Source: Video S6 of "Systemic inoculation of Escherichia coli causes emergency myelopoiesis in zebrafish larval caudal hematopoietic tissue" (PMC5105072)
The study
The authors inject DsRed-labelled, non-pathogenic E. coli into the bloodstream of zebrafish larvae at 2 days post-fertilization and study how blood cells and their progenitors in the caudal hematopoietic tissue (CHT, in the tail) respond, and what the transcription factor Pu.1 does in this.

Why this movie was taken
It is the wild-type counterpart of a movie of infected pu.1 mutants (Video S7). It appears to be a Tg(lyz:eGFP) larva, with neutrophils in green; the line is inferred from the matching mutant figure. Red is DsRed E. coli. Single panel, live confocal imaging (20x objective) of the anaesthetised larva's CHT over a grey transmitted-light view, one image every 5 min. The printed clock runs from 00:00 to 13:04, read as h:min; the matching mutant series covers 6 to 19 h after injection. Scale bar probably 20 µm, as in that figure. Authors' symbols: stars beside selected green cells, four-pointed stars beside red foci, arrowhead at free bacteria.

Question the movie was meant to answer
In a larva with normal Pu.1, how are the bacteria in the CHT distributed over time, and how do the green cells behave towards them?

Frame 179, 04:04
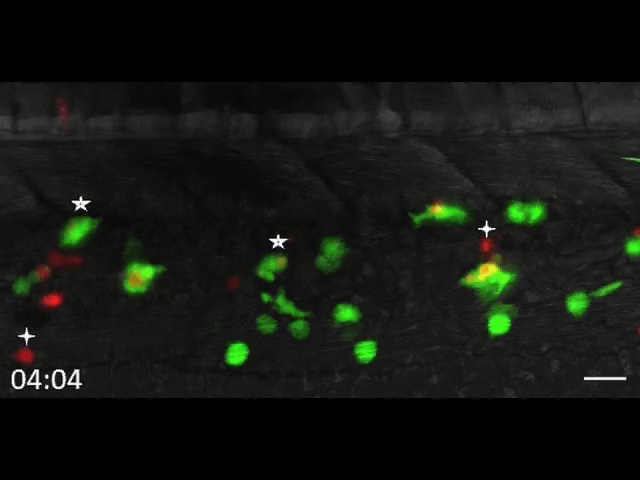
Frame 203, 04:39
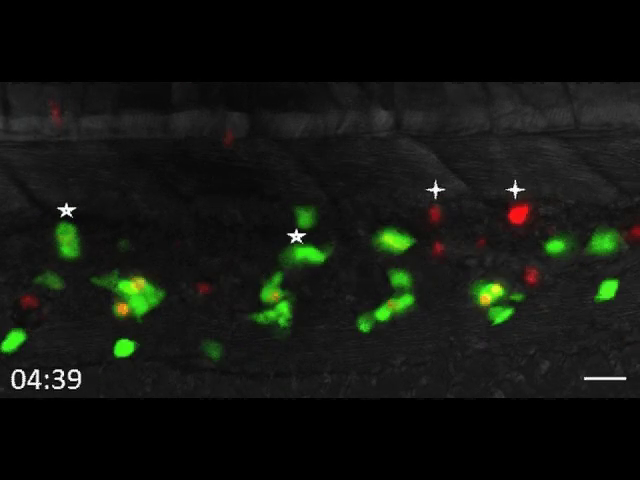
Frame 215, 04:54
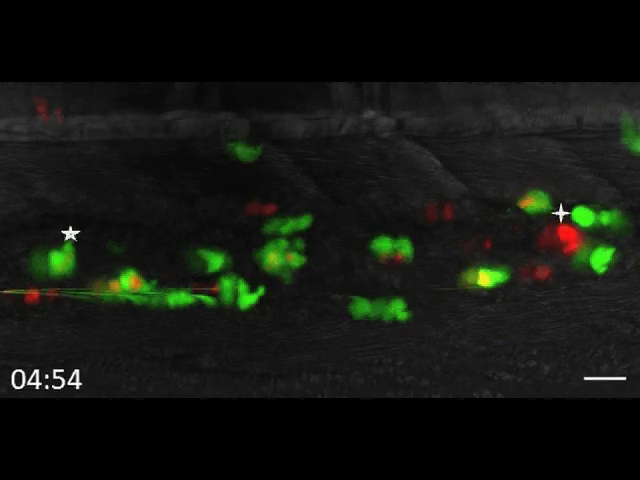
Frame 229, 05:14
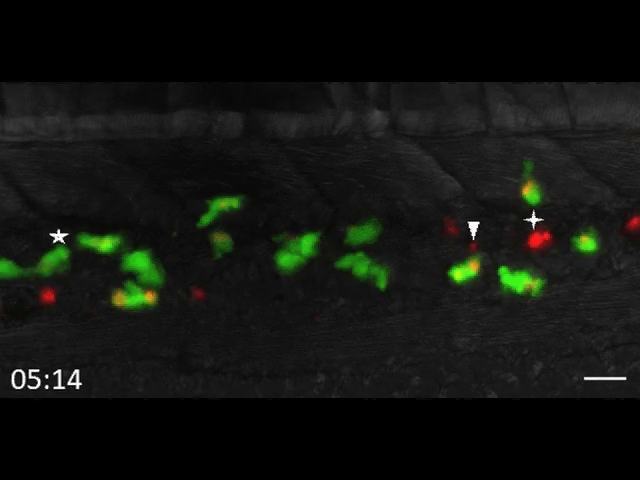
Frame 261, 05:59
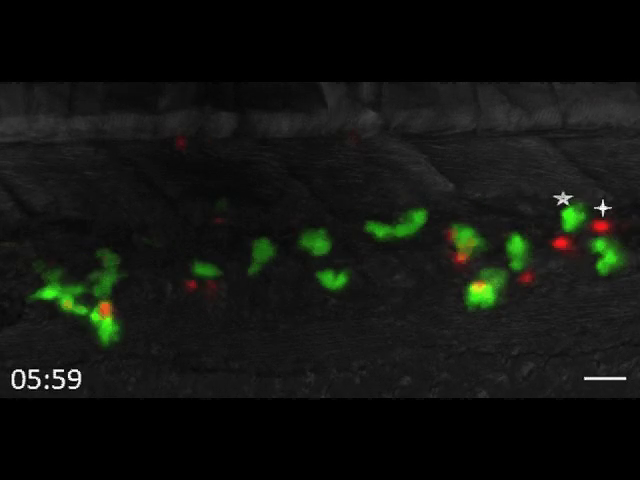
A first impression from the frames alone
Slanted eGFP streaks look like neutrophils sheared by flow, with opposite slants in the dorsal and ventral vessels. Seen: thin tilted eGFP threads recur at two levels. The dorsal ones descend toward one end of the tail (09:39, 09:59, 10:04). The ventral one at 13:04, roughly 160 µm long, descends toward the other end, as does a short tail on a ventral cell at 04:04. Each spans roughly one cell height. Known: blood runs tailward in the caudal artery and headward in the vein, and a line-scanned object in flow is sheared along its direction. Inference: if the scan runs from dorsal to ventral, the opposite slants match arterial and venous flow for a larva lying head toward the side where dorsal streaks begin, which also fits the myoseptum tilt. The streaks would then be circulating neutrophils, not long protrusions. At 13:04 the streak ends in a compact cell body, so a neutrophil may have detached from the vein wall during that scan or stack. A flow-drawn membrane tether remains possible. This would directly support transit in blood as the source of neutrophil turnover.

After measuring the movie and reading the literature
Neutrophils caught racing through tail artery and vein
Thin slanted green lines in the movie of an infected fish tail are best read as neutrophils carried by the blood and stretched into lines by the slow scanning of the microscope, slanting one way at the level of the artery and, in the single clear case, the other way at the level of the vein.

Neutrophils in a zebrafish tail either crawl through the haematopoietic tissue or travel in the blood. A movie with one image every five minutes should follow only the crawlers. What cannot be tested comes first: scan direction, line time, single slices and a vessel marker are missing, so flow direction and speed are inferred.

The slanted green lines are real and more numerous than the first reader saw. Just under the notochord, where the caudal artery runs, two detectors find streaks at the same 12 of 156 time points, and 12 of 12 descend to the right. All 12 are absent in the images before and after, so they are not standing protrusions. Only one ventral line was measured, at 13:04; it descends to the left, is taller than one cell, and lies in the last image, so its persistence cannot be tested.

The best control is Video S2, where the authors describe red bacteria moving through the vessels. Of 20 dorsal red segments, 19 descend to the right and one is flat; 10 of 10 ventral ones descend to the left. They fade as the blood is cleared. Mutant movie S7 agrees: 4 of 4 green dorsal streaks and 1 of 1 ventral. A point-scanning microscope draws row by row, so an object carried sideways lands further along in each row. With head left and top-to-bottom scanning, the slants give tailward arterial and headward venous flow. The dorsal streaks are therefore most likely circulating neutrophils.

Not every thin line obeys the rule. At 03:29, 04:54 and 05:04 flat smears cross the field, with mixed slopes and doubled cells; I attribute them to twitches. Flat objects at the notochord edge of S7 were also set aside. Both exclusions are judgements.

Two further claims are untested. The 13:04 body need not be a neutrophil letting go of the vein wall: S7 shows the arterial mirror image, and velocimetry reports curved traces as cells accelerate in a heartbeat. Nor does anything here count cells arriving or leaving, so blood transit as the source of turnover is unsupported. The late onset in this one larva coincides with a field or focus change, and the lack of streaks in the uninfected movie is weak because the filter missed visible cases elsewhere.

Circulating neutrophils have already been counted in the zebrafish caudal vein. What remains new is a chance sighting after E. coli injection, and a warning against reading such lines as protrusions. Figure 6 shows none; other figures were not opened.

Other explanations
1. Long protrusions or membrane tethers: about 3% for dorsal streaks, about 20% for 13:04. For: a body at the end, 23 µm height, no later image to test persistence. Against: gone one image later in 12 of 12 dorsal cases, slant fixed by level, and bacteria make the same lines in S2.
2. Body twitch or stage motion: under 3% for the slanted streaks. For: twitches occur (frames 153, 215, 222; S5 frame 449). Against: those smear many objects flat in one row; the slanted streaks are solitary with sharp neighbours.
3. Elongated cells crawling in vessels: about 3%. Crawling cells are thick and persist.
4. Detector noise or compression: under 1%. 27-93 grey levels against about 0 in neighbouring images.
5. For 13:04 only: wall detachment mid-scan, a slow cell caught by a pulse, or two slices projected together. Cannot be separated here.

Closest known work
Nearest: PMC8453019 (opened at passages). It counts circulating neutrophils per minute in the posterior caudal vein of wild-type and CD18-mutant zebrafish larvae at 3 and 5 dpf, 6 h after tail cut. Same: neutrophils in tail blood flow. Differs: sterile wound, spinning disc, deliberate count. Left as new: the same in E. coli-injected larvae, seen by accident as scan-sheared streaks at artery level.
PMC1955438 (opened at passages): confocal line scans in the zebrafish dorsal aorta give sloped traces, with curved parts from acceleration. Same principle; differs in deliberate line scans.
PMC6610068 (opened at passages): how scan and cell motion together distort apparent cell size; mouse red cells.
PMC11351726 (abstract opening only): LysM-EGFP myeloid cells counted in mouse blood.
PMC5105072 (source): circulating bacteria.

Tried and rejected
Grey-level variability to locate vessels: dominated by the cell-rich CHT, not decisive. Oriented filter: recovers 12 of 12 dorsal S6 streaks, but 0 of 1 ventral in S6, 0 of 1 ventral in S7, 3 of 4 green dorsal hits in S7 counting only time points (74, 139, 254, of which 74 is a red streak in a check, so 2 of 4 agree), and neither the S2 nor the S4 case; its zeros are uninformative. A first heavier version printed nothing. Late onset as biology: confounded by field or focus change. Red content of S6 streaks: red and blue rise alike, so no DsRed can be claimed; S7 neutrophils look yellow throughout. Speed: line time and resampling unknown. Detections on the scale bar, S7 notochord edge and branched S5 macrophages were discarded by eye.

